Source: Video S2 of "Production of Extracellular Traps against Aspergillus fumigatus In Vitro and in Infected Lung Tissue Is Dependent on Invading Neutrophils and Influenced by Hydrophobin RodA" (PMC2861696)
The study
The authors ask whether neutrophils release NETs, extracellular fibres of nuclear DNA carrying granule proteins, when they meet A. fumigatus, in culture and in infected mouse lungs, and what controls this.

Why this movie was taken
It tests what the extracellular material seen in these co-cultures is made of. Freshly isolated human neutrophils were incubated with swollen A. fumigatus conidia for about 180 min, then stained and moved to a microscopy chamber. DNase I, an enzyme that cuts DNA, was added at the chamber border immediately before filming (0 min). Single panel, widefield time-lapse at 37°C, transmitted light overlaid with fluorescence: propidium iodide (red) stains extracellular DNA and the DNA of dead cells; calcofluor white (blue-pink) stains fungal conidia and germ tubes. Two frames per minute; the printed clock runs from 0.0 to 29.5 min. Scale bar 20 µm.

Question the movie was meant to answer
Does the propidium iodide-stained material change after DNase I is added, and if so when, where and how?

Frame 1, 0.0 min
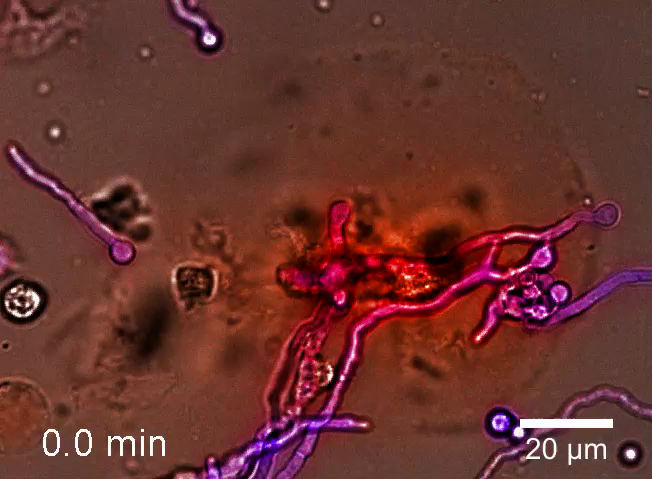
Human neutrophils have met *Aspergillus fumigatus* for about three hours, long enough for the swollen conidia to germinate into calcofluor-stained germ tubes and short hyphae, some with the round parent conidium still attached. Neutrophils normally engulf conidia, but germ tubes this long are hard to swallow. In other work, neutrophils can then release decondensed chromatin carrying histones and granule proteins, which sticks to the target.

Here a hazy propidium iodide-positive cloud, roughly 100 µm across and so far wider than a single neutrophil, surrounds a knot of crossing hyphae. It is brightest around a granular mass at the centre, probably the remains of one or more dead neutrophils, and fades outward to a faint curved margin. Hyphae inside the cloud carry more propidium iodide signal than the isolated germlings outside, consistent with DNA coating their walls, though dye entering damaged hyphae or out-of-focus glow could add to this. A few rounded cells nearby show little propidium iodide, so their membranes are probably still intact, but a swollen, diffusely stained body at the field's edge is probably a dead or dying neutrophil.

Propidium iodide shows nucleic acid but not how the material is held together. DNase I tests that: if DNA is the scaffold, cutting it should disperse the cloud while the chitin-containing fungal walls persist. The enzyme must first diffuse in from the chamber border, and the cloud still appears extensive.

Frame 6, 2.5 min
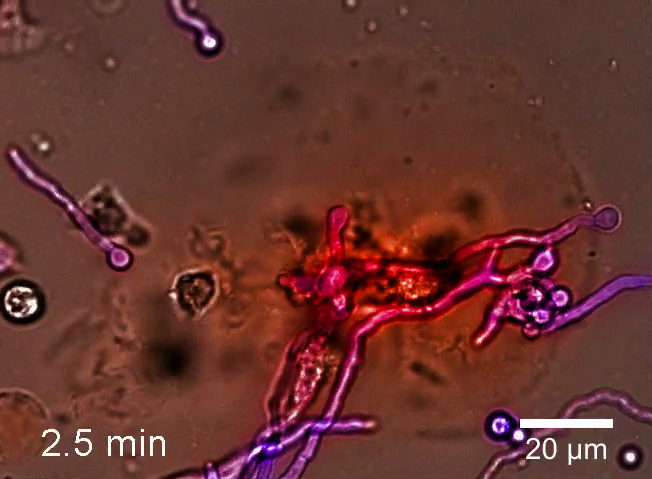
The propidium iodide-positive cloud is holding together around the hyphae, but its fringe is already slightly weaker. The centre keeps its full signal, while the outer haze has lost roughly 15% by 2.5 min, and the faint curved margin persists. Uniform bleaching should have dimmed the centre too, so some thinly held DNA may be leaving, though a small bleaching or illumination effect cannot be excluded. DNase I has probably not yet made enough cuts in the dense part. Long, entangled chromatin can hold together through many breaks before fragments come loose, so this early stability does not argue against a DNA scaffold.

The living neutrophils change more. The cell at the cloud's edge repeatedly extends and withdraws small ruffles while staying in place, and the one beside the isolated germling shifts and spreads against the germ tube. Both remain low in propidium iodide. Such remodelling within half a minute implies active actin and an intact membrane, supporting the earlier reading that these cells are alive. Bodies in the conidial cluster also rearrange, perhaps moved by an attached neutrophil. Some neutrophils therefore still probe the fungus alongside the extracellular DNA, with no new release visible.

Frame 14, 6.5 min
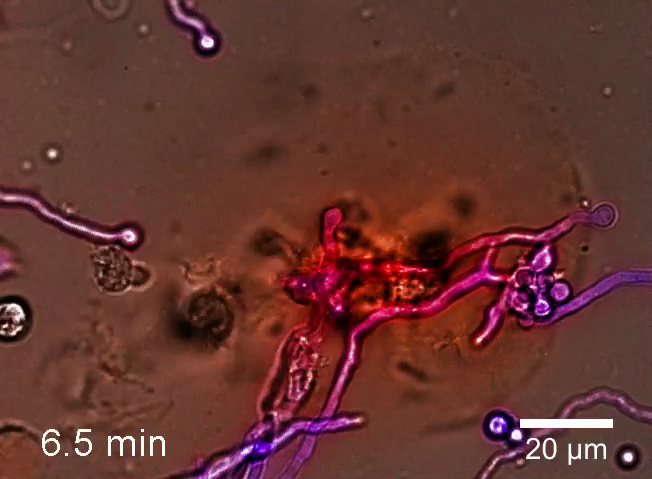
The propidium iodide-positive scaffold may be starting to give way, but it is still largely intact. The cloud keeps its shape until about 5 min. By 6.5 min the haze around the hyphal knot and toward the neighbouring neutrophil is modestly weaker, while the outer margin and hyphal coating persist. Around 6 min debris beside the knot also shifts, and some entangled hyphae move by a micrometre or two. This fits DNase I making the first cuts that loosen a DNA mesh, though bleaching, focus or gentle flow could contribute, so this is a hint rather than proof.

The isolated germling swings abruptly between 6.0 and 6.5 min, and its neutrophil, rounded until then, ends up flatter, below the conidium. The neutrophil may have pulled it, but a free rounded cell shifts nearby too, so flow is possible. The neutrophil at the cloud's edge keeps reshaping, then spreads or leaves focus, still low in propidium iodide. It gives no sign of releasing new DNA.

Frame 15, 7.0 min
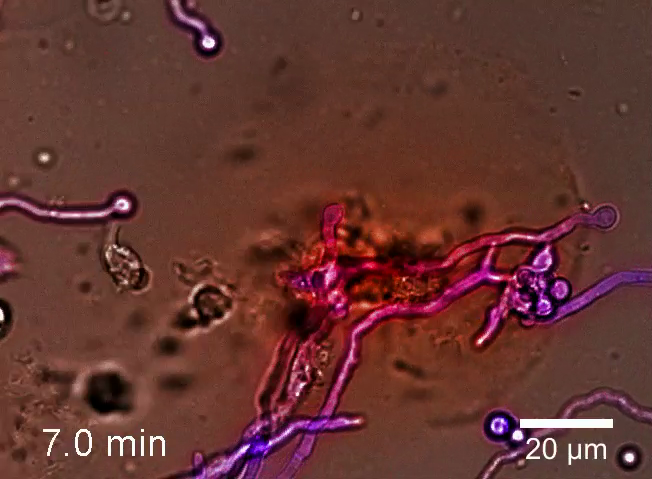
The extracellular DNA scaffold now appears to be loosening, which strengthens the earlier hint. In half a minute the propidium iodide signal in the granular core falls from about 94% to 74% of its starting level, and it drops along the upper hypha too, while the calcofluor-stained walls persist. Beside the cloud, a mat of faint strands visible until 6.5 min has broken up, leaving loose dark bodies in its place, as expected if DNase I is cutting strands that held them. Much of the haze and its far margin remain, so digestion is partial, and a focus change could account for some of the dimming.

Several objects come loose together. The isolated germling swings upward, the free rounded cell slides outward and the swollen propidium iodide-positive cell at the field's edge slips away downward. These different directions suit release from a shared mesh better than a uniform current, though eddies remain possible. The germling's neutrophil elongates away from the conidium, trailing a thin extension toward the germ tube, probably a still-adherent tail stretched by migration or flow. The neutrophil at the cloud's edge is again compact and sharply outlined, so its earlier apparent spreading was probably partly defocus. Both neutrophils stay low in propidium iodide.

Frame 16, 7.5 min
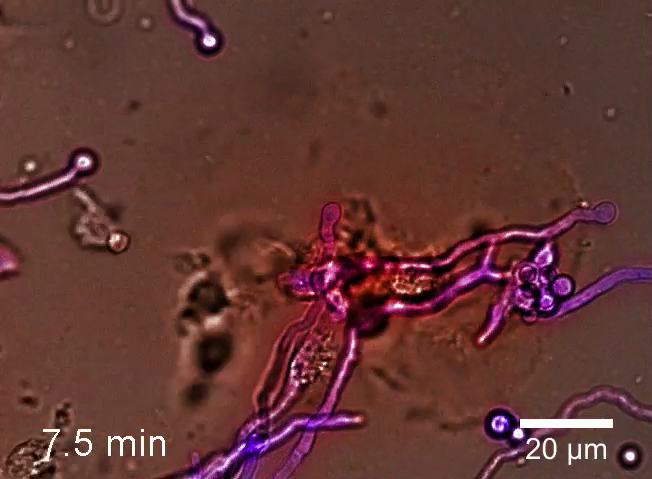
The extracellular DNA cloud is now clearly breaking up, and it is thinning throughout rather than from the outside in. Between 7.0 and 7.5 min the signal around the granular core falls from about two-thirds to two-fifths of its starting level, at least as steeply as the outer haze, which still holds just over half. The fringe started faint, so its curved margin, visible at 7.0 min, is the first part to become nearly invisible. The side toward the conidial cluster falls slightly ahead of the side below the knot. Nearby hyphae stay similarly sharp, so defocus alone is an unlikely cause. DNase I has probably reached the whole mesh and cut enough strands for fragments to drift away; in other work DNase I dims synthetic DNA-histone meshes rather uniformly [PMC9959986].

Dark bodies that hung around the cloud disappear or turn up elsewhere, including one now beside the lower hypha, consistent with release from the mesh, though flow may carry them.

The isolated germling swings by roughly 10 µm and its neutrophil shifts with it, still joined by the thin extension. This supports an adherent tail and favours passive movement over migration. The neutrophil at the cloud's edge blurs against neighbouring bodies, so its state is unclear.

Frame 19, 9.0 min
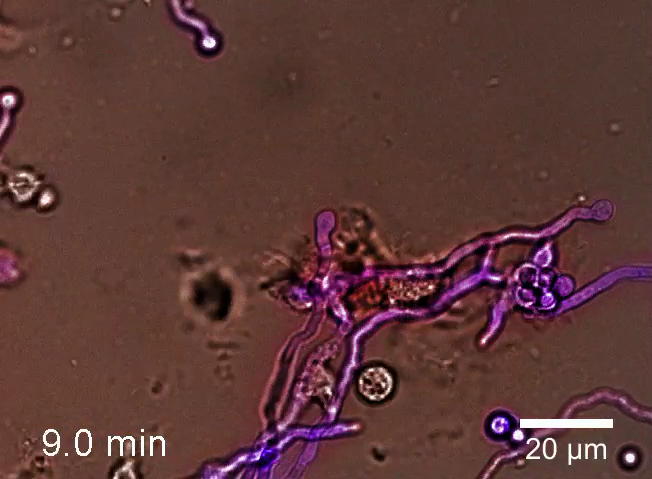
DNase I has now removed most of the extracellular DNA cloud. The propidium iodide haze falls to about 40% of its starting level by 8.0 min and 20% by 9.0 min, and the hyphae lose their propidium iodide signal while calcofluor still outlines their walls. The DNA signal on the walls was therefore mostly enzyme-accessible, or glow from the cloud. Such rapid loss after minutes of near-stability suits a mesh falling below the connectivity that held it together, and argues against steady bleaching. A small, dimmer patch persists in the granular core, probably compact DNA in dead-cell remains, although most of the core's signal has gone as quickly as the haze.

A round, granular cell of neutrophil size, low in propidium iodide, comes into focus over the lower hypha, then moves about 9 µm clear of it; it was possibly the dark body there earlier, freed from the mesh. The neutrophil between the lower hyphae reshapes and extends pointed protrusions toward one, so it is probably alive. The isolated germling and its neutrophil move away together, probably carried by flow.

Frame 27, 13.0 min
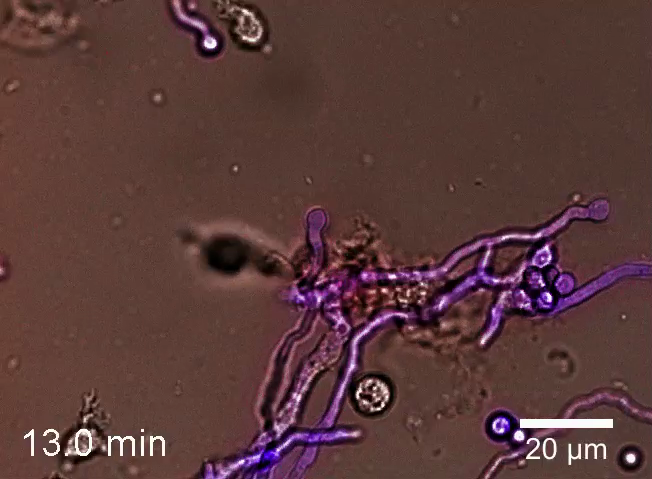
DNase I now clears the last of the haze, which is under a tenth of its starting level by 10 min. The core of the knot keeps its granular texture, but its small propidium iodide patch weakens more gradually, leaving a faint remnant by 13.0 min. This would fit compact chromatin in dead-cell remains that is harder for the enzyme to reach, although bleaching could contribute. Granular debris with little propidium iodide comes into focus below the knot, perhaps non-DNA residue settling as the mesh goes. The hyphae stay entangled and calcofluor-positive, so the visible DNA was not all that held the knot together.

Surviving neutrophils still engage the fungus. The one between the lower hyphae withdraws its pointed protrusions by 10.5 min, then stretches into a thin sleeve along one hypha toward the round fungal body at its upper end. It stays low in propidium iodide, so this is probably actin-driven spreading, perhaps an attempt to engulf a hypha too long to swallow. The out-of-focus dark body beside the knot, probably the neutrophil from the cloud's former edge, keeps changing shape and reaches toward the knot. Another neutrophil enters at about 11 min and travels roughly 30 µm in 2 min to lie beside the upper germling, plausible for crawling, though flow may help. No new DNA release is visible.

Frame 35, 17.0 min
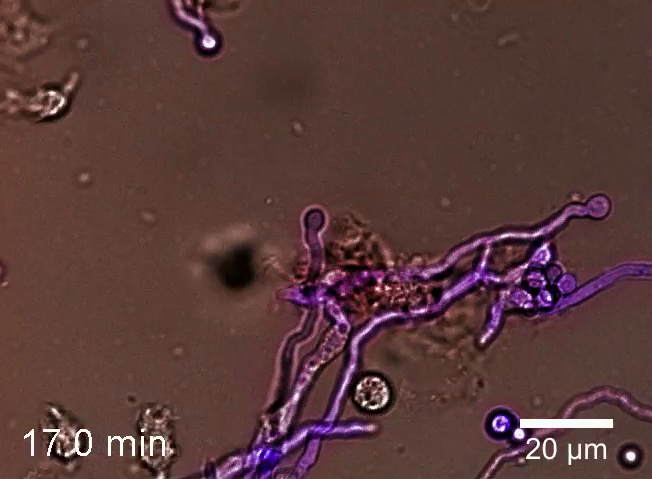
The extracellular DNA network has stayed dispersed. Only a weak propidium iodide signal remains in the granular core, with little clear loss since 13 min, so DNase I has probably removed most of the accessible DNA and left chromatin shielded inside dead-cell remains. That debris and the tangled hyphae persist.

Living neutrophils now account for most of the change. The cell beside the upper germling passes it without engulfing it, then crawls about 45 µm away by 17 min with a broad front and a narrow trailing tail. About 11 µm/min is typical of neutrophil crawling, and other cells move in different directions near the lower hyphae, so active migration fits better than the flow I allowed for earlier. The neutrophil stretched along a hypha keeps its sleeve shape, suggesting stable adhesion.

The horizontal lower hypha's tip ends about 3–4 µm further out, mostly late and abruptly, so sliding is likelier than growth. No new DNA release is visible.

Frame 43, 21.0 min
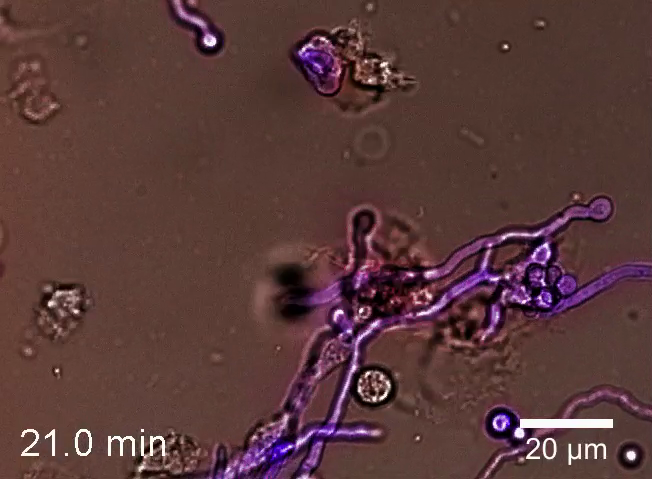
Neutrophils are now visibly moving fungal material, with a dead cell in tow. From about 17.5 min a group crosses the upper germling, which stays in place; by 20 min it is clear of it and by 21 min about 20 µm beyond. A calcofluor-positive body travels with it, probably fungus attached to or partly engulfed by one cell. Two lively members change shape and stay low in propidium iodide, but a rounded, swollen companion is diffusely stained, so its membrane has failed. Its signal survives beside the digested cloud, perhaps because its DNA is still sheltered inside. The cargo moves at roughly 11 µm/min overall, faster after 20 min, which suits crawling.

The hyphal knot is also being pulled together. Its upright germ tube slides about 10 µm toward the granular core over 4 min, and the hypha beneath draws closer to its neighbour, while the far hyphae and the free round cell barely move. Local traction therefore fits better than general flow. The sleeve-like neutrophil, now bulkier lower down, may be reeling in these hyphae, though the shape-changing dark body, probably a neutrophil above focus, repeatedly touches the knot's free hyphal end and could be pushing or pulling. This revises my reading of the sleeve as stable.

The core darkens as it is compacted, keeping a propidium iodide remnant, and the DNA cloud does not re-form.

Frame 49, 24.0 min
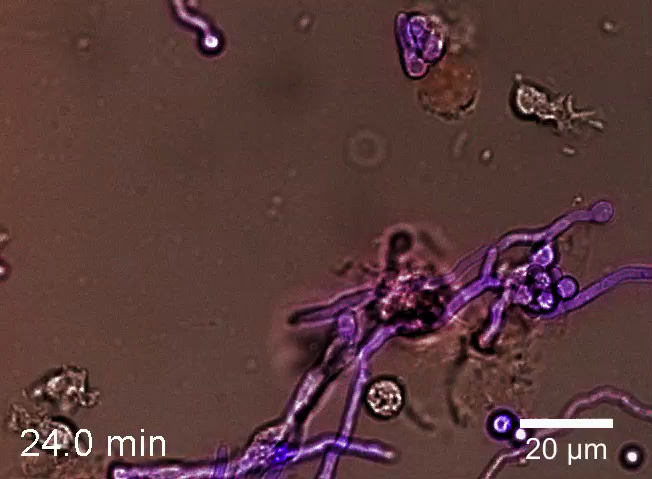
Neutrophils are still hauling fungus and the dead cell. The swollen, propidium iodide-positive cell moves about 19 µm with its neighbours, probably dragged, and DNase I has not erased its signal. One lively neutrophil stretches a tail back to it, then pulls free by 24 min at about 13 µm/min. The calcofluor-stained cargo now resolves into several rounded profiles, probably clumped conidia. In the study's enzyme-free companion movie, a similarly swollen, diffusely stained cell preceded a DNA cloud, so this one may have stopped part-way to release, but that is a guess.

The knot keeps contracting: its upright germ tube moves another 8–9 µm as the granular core shifts and rearranges. The dark body separates from the knot's free hyphal end by 22 min without stopping this, and the sleeve-like neutrophil thins on the opposite side. Both are therefore less likely drivers than I suggested; living neutrophils may be pulling within the core.

The long lower hypha also swings. Its rounded rear end comes into view at 23.5 min as its tip slides a few micrometres further out, so the roughly 60 µm filament is moving as a rod, perhaps turned by the cells attached where hyphae cross. The core's propidium iodide remnant persists, without a new DNA cloud.

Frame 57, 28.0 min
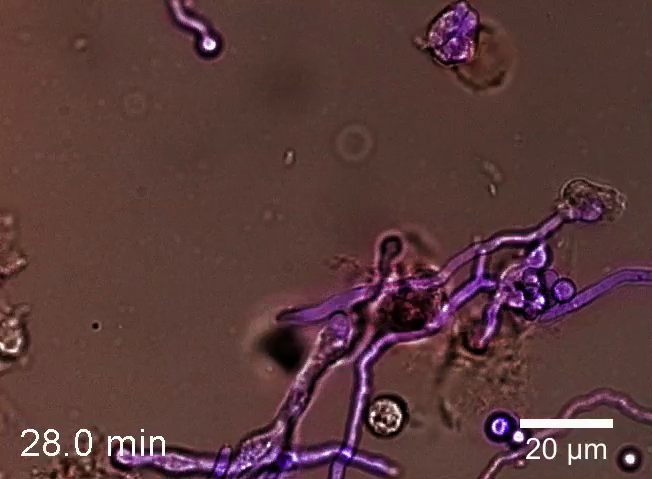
A living neutrophil now renews contact with the fungus, while the DNA cloud stays gone. The cell that pulled free of the dead one changes course, heads for the upper hypha of the knot, covering roughly 17 µm in the first minute, wanders along it with changing protrusions, and by 28 min is spread over its round end, probably the parent conidium. Turning toward the target and then spreading on it fits surface recognition and attempted engulfment, which the attached hypha should prevent from closing. It remains low in propidium iodide.

The towing group has slowed, advancing only about 8 µm. Its compact conidial clump turns while ruffles appear on alternate sides, so a living cell probably still holds it. The dead cell stays alongside, swinging around the clump. Its propidium iodide signal fluctuates as cells overlap it but does not clearly fade, so its DNA still seems protected from the enzyme.

The knot's contraction has stopped. The upright germ tube, upper hypha and conidial cluster all shift together by only 1–2 µm, which carries the germ tube slightly back rather than further inward, so the pull on it has probably relaxed. The lower hypha keeps its length and new position. A dim propidium iodide remnant persists in the core.

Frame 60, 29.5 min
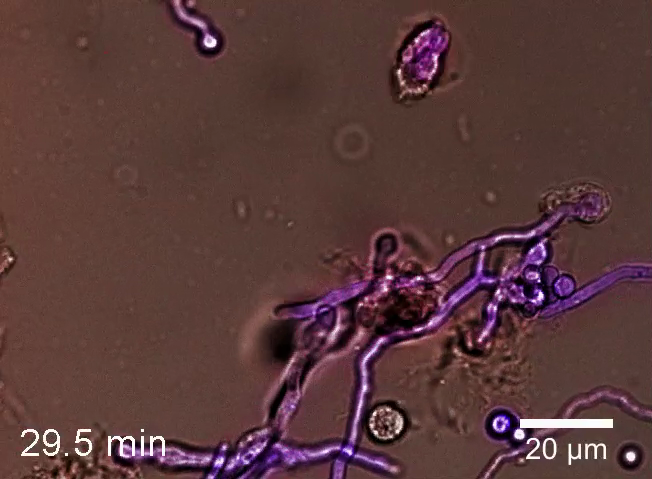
The extracellular DNA stays dispersed to the end, while cells remain mechanically active. Within the knot, the granular core spreads about 4 µm to one side, a rounded lobe appears above the upper hypha, and the round fungal end at the sleeve-like neutrophil shifts about 4 µm. Contraction has therefore given way to rearrangement, probably from living cells pushing or pulling inside the debris, though flow or refocusing could contribute. The core's dim propidium iodide remnant persists.

The neutrophil on the upper hypha repeatedly changes its protrusions, then stretches back along the hypha, still unable to enclose it. The conidial clump moves about 8 µm, led at the end by a granular, probably neutrophil, margin. Its dead companion is no longer distinct after 28.5 min; it vanishes within one frame as the clump gains propidium iodide-like signal, which suggests overlap, though engulfment or detachment is possible.

Overall, the cloud's collapse mainly between 6.5 and 9 min, with fungal walls spared, supports a DNA scaffold. This movie includes no enzyme-free control, but in the study's companion movie, without DNase, a propidium iodide-stained cloud keeps its brightness for about 45 min, so such clouds do not simply fade or fall apart under filming.

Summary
Human neutrophils surround germinated *Aspergillus fumigatus*, which is too long to engulf completely. At 0 min, a propidium iodide-positive DNA cloud, roughly 100 µm wide, covers a hyphal knot and a granular core that is probably dead-cell remains. No DNA release was filmed, so the cloud's source cells are inferred. After DNase I addition, the outer haze dims slightly by 3.5 min and the core holds. The cloud loosens by 6.5–7 min, when nearby strands break up and a germling and several cells come loose. About half the haze remains at 7.5 min, a fifth at 9 min and a tenth at 10 min. A weak core signal persists to 29.5 min, while calcofluor-stained walls remain.

Many neutrophils stay low in propidium iodide and mobile, crawling at roughly 11–17 µm/min. From about 17.5 min a group carries fungal material, probably clumped conidia, together with a swollen, propidium iodide-positive dead cell whose signal outlasts the cloud. Between 17 and 24 min, the knot is drawn inward, probably by cell traction, and then stops. By 28 min, one neutrophil has spread over a hypha's round end. The DNA cloud does not re-form.

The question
Yes. The propidium iodide-stained cloud largely disappears after DNase I is added, mostly between 6.5 and 9 min. After a slight early dimming of the fringe, it thins throughout: the signal around the core falls at least as fast as the outer haze, and the faint fringe only looks gone first. A small patch in the core fades slowly and incompletely. The 0.0, 7.0 and 13.0 min frames show extensive, loosening and dispersed stages; 21.0 and 29.5 min show no recovery.

The movie answers clearly when and where the material changes, and supports DNA as what holds it together. Persisting hyphae and abrupt loss argue against defocus or steady bleaching. The study's companion movie without DNase (Video S1) shows a stained cloud keeping its brightness for about 45 min. Neither movie tests adding fluid without enzyme, so flow could have helped carry loosened material away. Granule proteins were not labelled, so NET identity is not proven here.

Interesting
1. *Delayed, abrupt collapse.* The cloud mostly resists for 6 min, then loses most of its signal within about 3 min, with no clear inward-moving front. The mesh may fail once too few connections remain, although the enzyme's arrival time could explain the delay. Confidence: moderate. Test: film labelled DNase I, with dose series and heat-inactivated enzyme.

2. *Neutrophils hauling fungus.* Cells tow a conidial clump and a dead cell, and an upright germ tube in the knot slides nearly 20 µm over 17–24 min. Living neutrophils may gather fungus too large to swallow, and DNA loss may free it to move; another movie of the study (Video S10) also shows neutrophils bringing fungal fragments together. Confidence: fairly high for towing, moderate for knot traction, low for the DNA link. Test: label live cells, inhibit actin, and compare with undigested clouds.

3. *Little hyphal growth.* The short hypha beside the conidial cluster does not clearly lengthen, and the long lower hypha, once both ends are visible, stays about 60 µm long from 23.5 to 29.5 min although its tip had slid outward. Growth may be restrained by neutrophils, limited nutrients or calcofluor itself, or be too slow to see here. Confidence: low. Test: measure unstained fluorescent hyphae with and without neutrophils, DNase I or calcofluor.

